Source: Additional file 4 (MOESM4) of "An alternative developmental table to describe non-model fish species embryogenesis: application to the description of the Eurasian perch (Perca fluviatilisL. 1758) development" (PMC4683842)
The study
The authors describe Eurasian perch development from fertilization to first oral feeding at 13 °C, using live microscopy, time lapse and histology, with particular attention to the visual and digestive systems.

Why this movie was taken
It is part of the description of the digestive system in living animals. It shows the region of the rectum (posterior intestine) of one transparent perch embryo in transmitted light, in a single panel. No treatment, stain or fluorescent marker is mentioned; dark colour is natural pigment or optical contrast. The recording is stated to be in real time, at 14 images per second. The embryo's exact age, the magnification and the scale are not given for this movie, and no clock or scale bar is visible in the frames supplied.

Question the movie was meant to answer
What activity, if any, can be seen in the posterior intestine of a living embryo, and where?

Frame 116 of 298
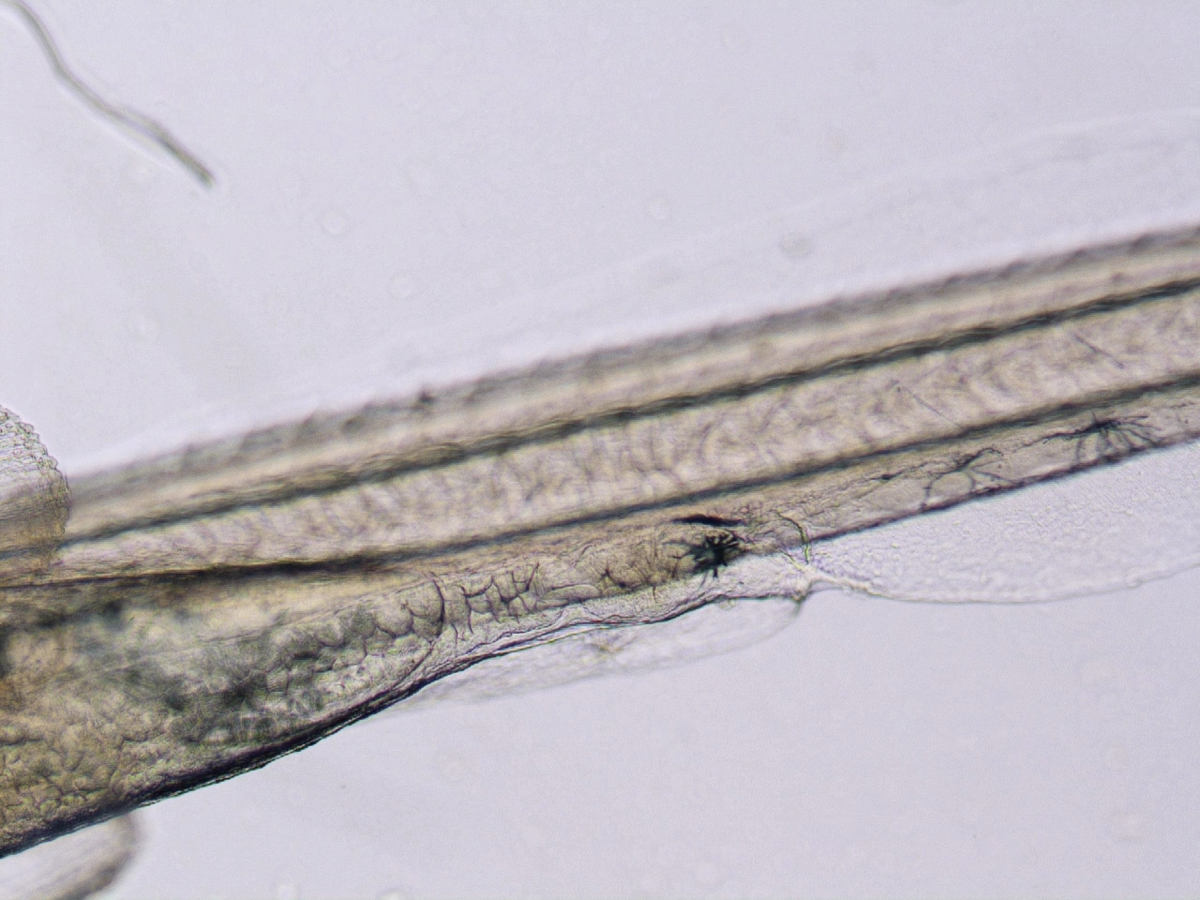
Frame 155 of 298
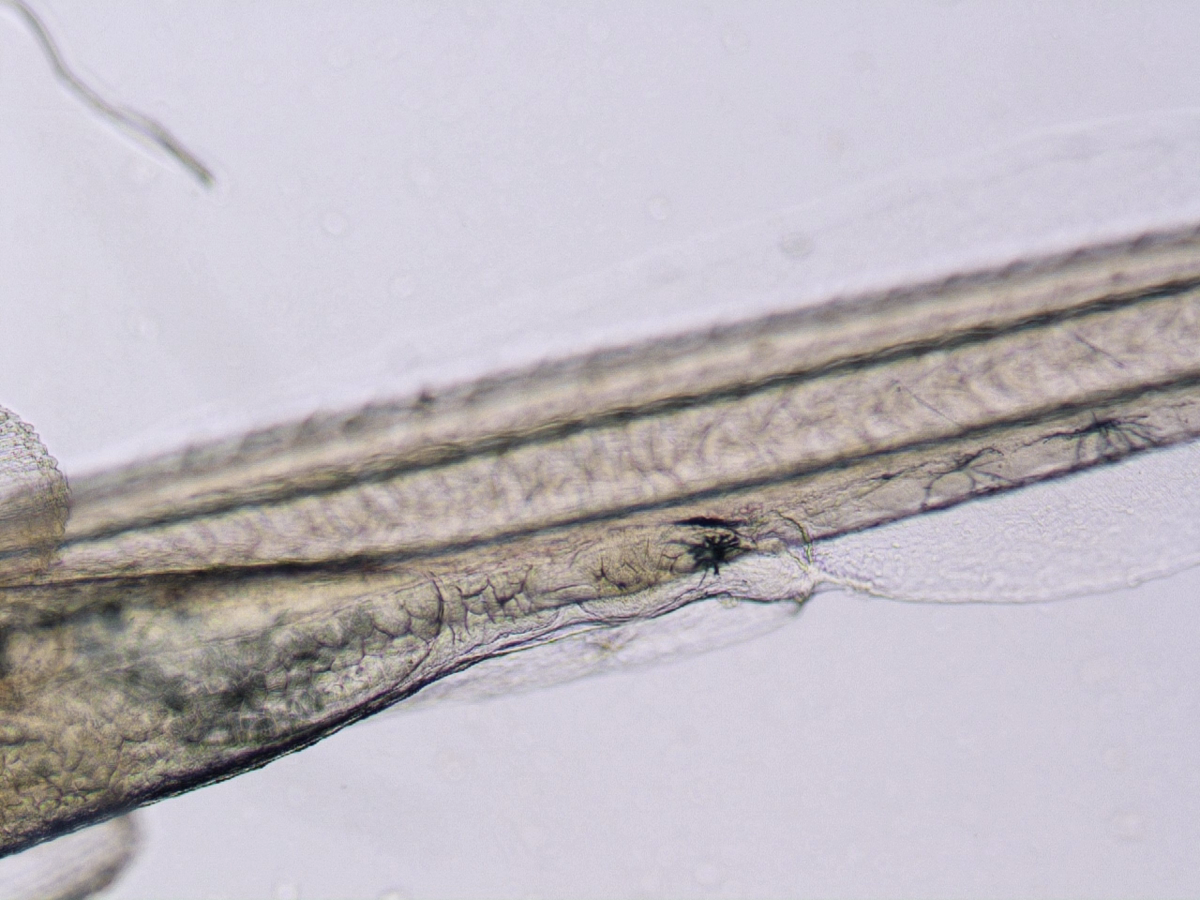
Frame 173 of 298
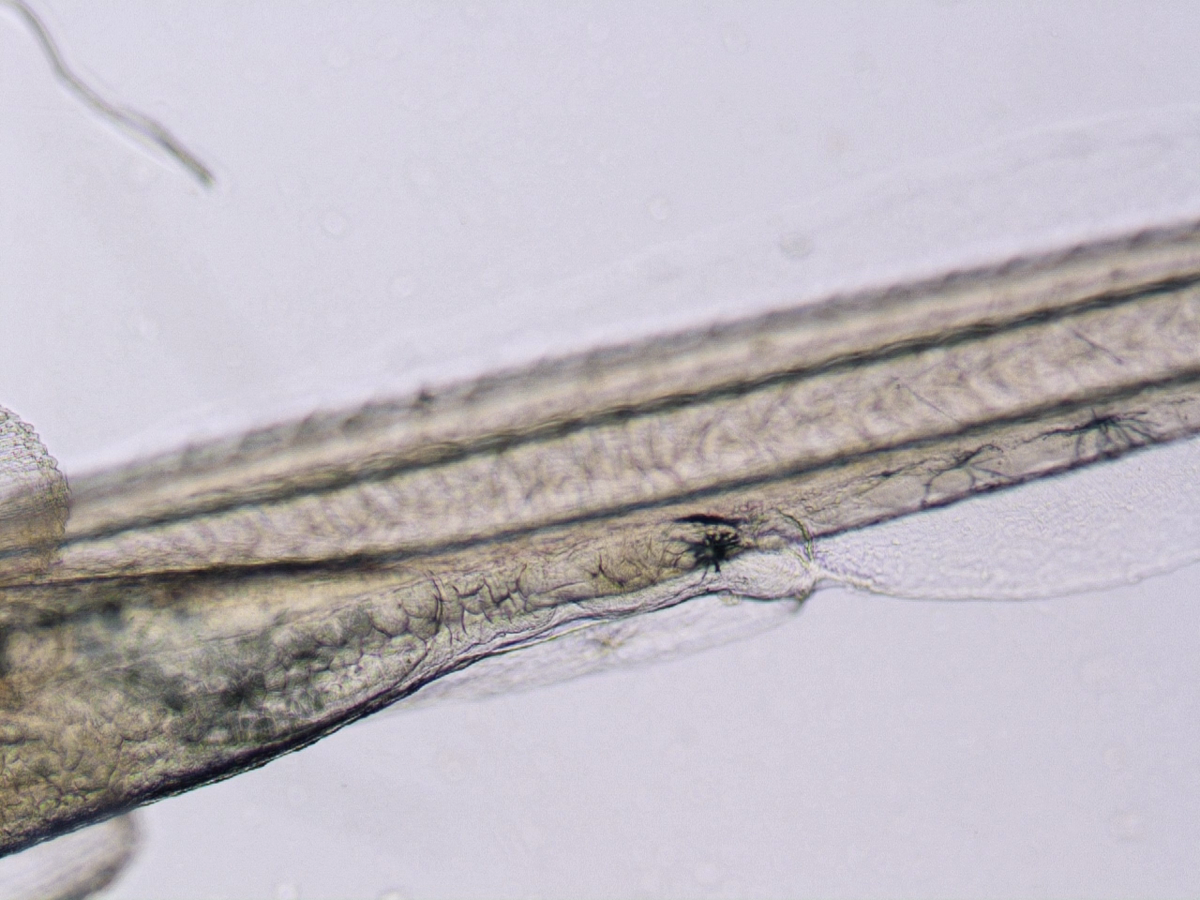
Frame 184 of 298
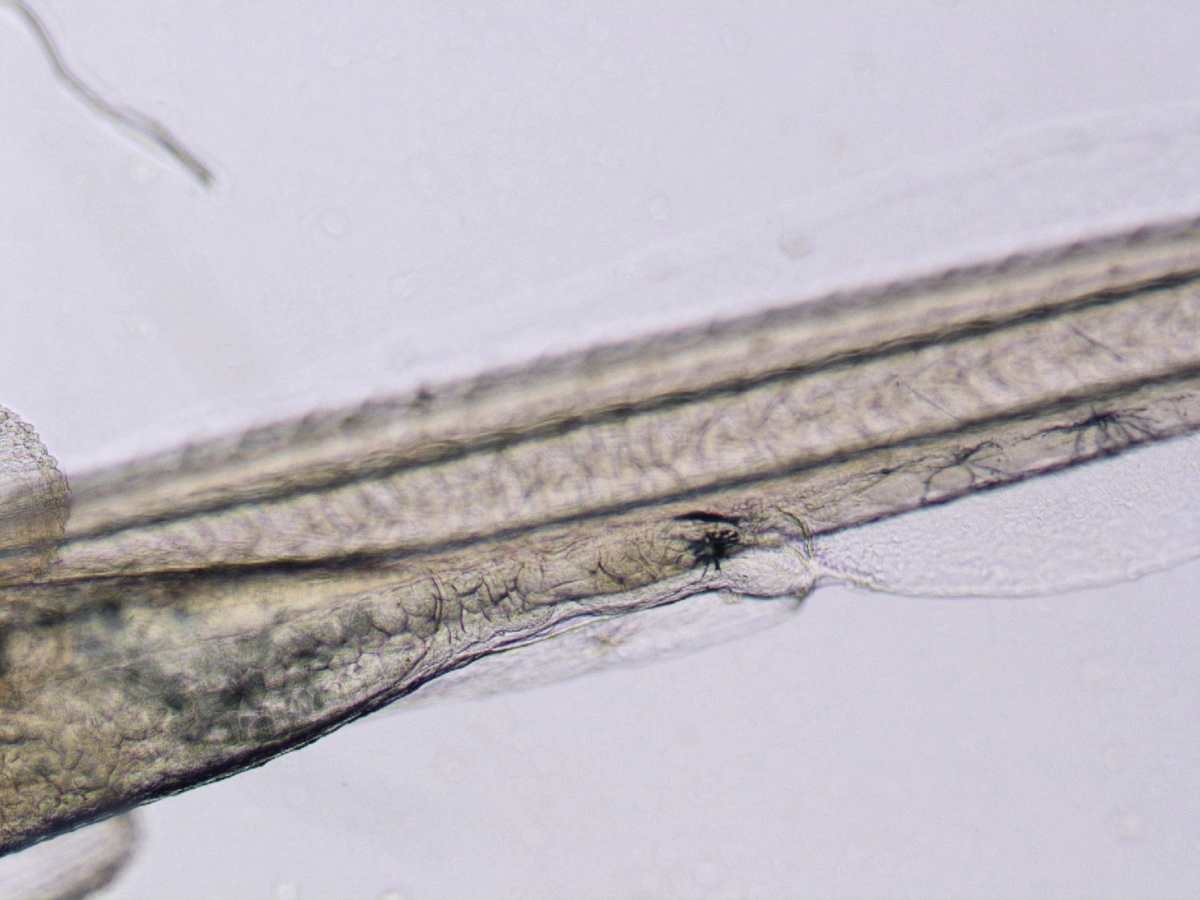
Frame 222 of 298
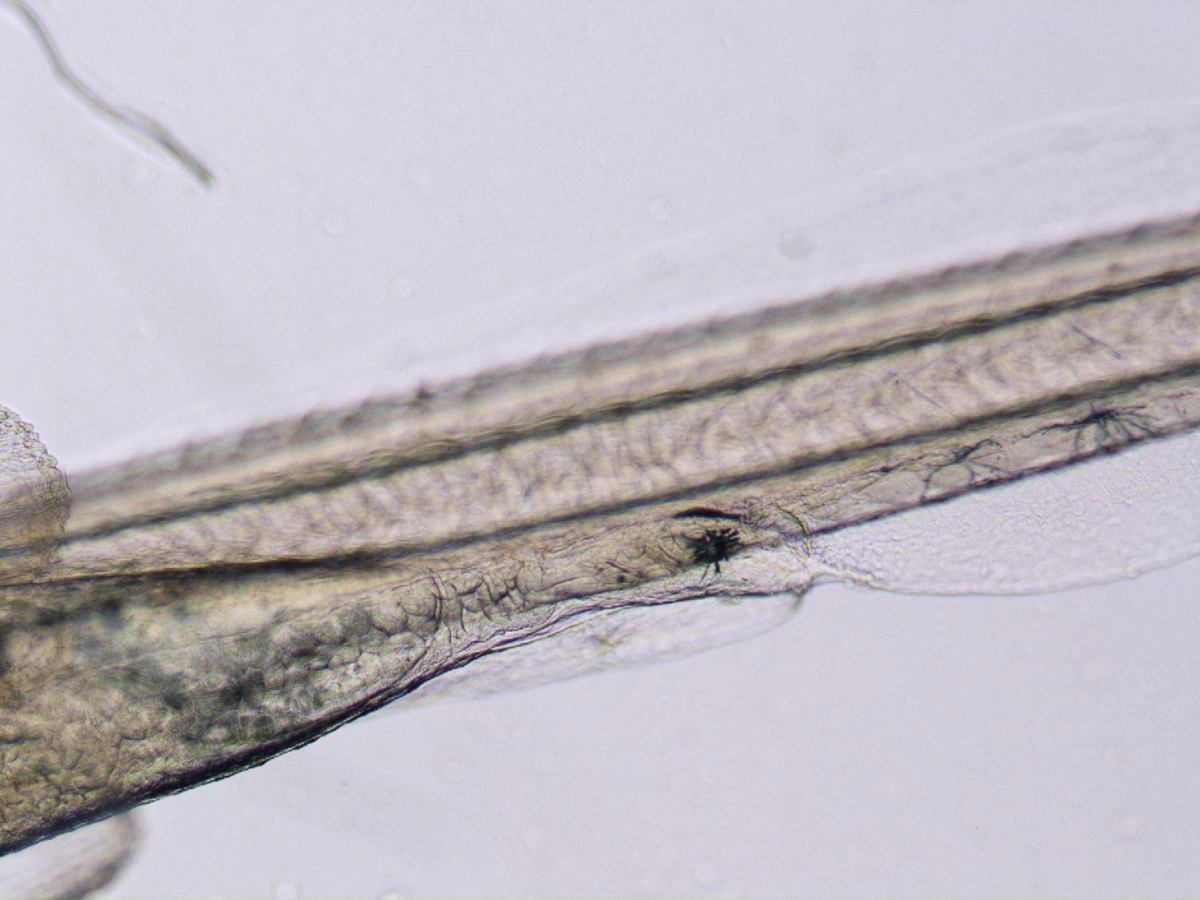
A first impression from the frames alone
A headward (retrograde) constriction starts just ahead of the vent and relaxes in the same order. Seen: the ventral outline lifts first beneath the melanophore (from about 7-8 s), then at successively more anterior levels. It later drops outward in the same vent-to-head order, rebuilding the pinch-and-bulge shape of frame 1. The axis moves less and without this pattern. Known: in fed zebrafish larvae, rectal waves run more often headward than ventward [PMC11611181]. Inference: circular smooth muscle is recruited from a vent-side start site. The background does not say that the embryonic perch rectum contracts toward the head. The wave could mix contents or draw water inward, but transport is not visible.

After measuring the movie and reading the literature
Perch embryo's rectum squeezes toward the head
In one filmed perch embryo, one complete squeeze of the last part of the gut began just ahead of the vent and travelled toward the head over about two seconds, then relaxed in the same order.

Limits first: this is one complete wave in one embryo over about 12.5 s. No longer record, second animal or tracer exists, so rhythm, usual direction and function cannot be tested. MOESM3, the only other movie opened, shows a quiet rectum at unstated age.

What is seen is a squeeze that travels toward the head. The caption calls the movie peristaltic undulations of the rectum from smooth muscle contraction, and the text dates their start to 10 dpf. In the passages read and seven figures opened I found no direction, start site or speed.

After removing repeated frames and locking images to the trunk, the lower outline of the gut lifts first beneath the dark pigment cell just ahead of the vent, then farther forward. Half-lift comes at 4.7 s there and at 6.5 s 80 px closer to the head. Recovery follows the same order. Speeds are about 44-49 px/s for contraction and 38-44 px/s for recovery. Optical flow and velocity lags agree. The first reader's 7-8 s onset should be about 4.2 s.

Some measurements count against a simple ring. The upper wall sinks only near the pigment cell; farther forward it is still or moves slightly upward, so narrowing there comes from the lower side. Gut tissue also slides headward by 10-17 px, which suggests longitudinal shortening as well. The tail lifts from about 6.3 s and overlaps the forward part of the wave, though the squeeze began about two seconds earlier; onset times before the lift still run headward, more noisily (r -0.89). Ahead of about s=630 the order is unreliable, and one relaxation lag there runs the other way.

The starting phase recurs after about 12 s, but this is one interval, and the final shape differs from the first by up to 2.9 px along the rectum and 4.7 px near the vent.

Direction is therefore supported for this event. Circular muscle and a vent-side start site for excitation are inferences; mixing or water intake is untested.

The nearest paper opened reports headward rectal waves outnumbering ventward ones in fed zebrafish larvae. Zebrafish also have a rapid anal movement, and chick hindgut waves can run headward before feeding. What remains is one measured example in perch: a new case of a known kind.

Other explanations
1. Tail or body movement (0.05): it overlaps the forward part of the lift, but onset precedes it, trunk motion is removed, and relaxation keeps the same order.
2. Focus change or repeated frames (under 0.02): repeats are regular; tracked landmarks match at 0.93-0.99.
3. Longitudinal pull shifting a fold headward, appearing as a wave (0.12 as main cause): supported by 10-17 px axial motion and by the still dorsal wall at s=600-660; opposed by two-sided narrowing with only about 2-4 px axial shift at s=700-720.
4. Bladder or anal-canal movement as prime cause (0.05): may explain the bulge at s=740-780, not the ~2 s lag over 70 px in both lift and drop.
5. Water drawn in at the vent: a function, not a rival to the wave; no particle seen entering, so untested.

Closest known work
Nearest: PMC11611181 (opened). Kymographs of 7 dpf zebrafish show mixed waves at the rectal end, significantly more headward than ventward. Same: headward rectal waves in a fish larva. Differs: fed, briefly fasted, anaesthetised zebrafish. What is left as new: one measured example in a yolk-bearing perch, with its start site.
PMC8821699 (opened): zebrafish ascending waves from a bolus; ventward regular movements at 1.1-1.7/min in fed and unfed larvae; a rapid anal movement at 7.7/min. No headward rectal wave in the passages read.
PMC5319669 (opened): chick embryo waves run from the hindgut toward the umbilicus at E6-E8. Explanted bird gut.
Holmberg et al. 2007 (zebrafish spontaneous motility) is cited in PMC8821699, not opened; it may already cover pre-feeding waves. Searches in open papers found no direction measurement in perch.

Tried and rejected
Patch phase correlation on the melanophore region aliased (up to 30 px jumps) and was dropped. A first lag test saturated at its 1.8 s limit for s<=640 and was rerun with a wider range. At s=620 the relaxation lag came out negative (-1.14 s, r 0.69), against the trend; with s=630 (r 0.69) it is below the quality of the rest. Template tracking drifted at the s=527 and 625 features and is not used for return. Simultaneous narrowing and tail lift as cause were rejected. A uniform ring along the whole rectum was tested and not supported. "Unfed" was removed from the title: yolk is present, but feeding state is inferred. Micrometre speed not claimed; no scale.

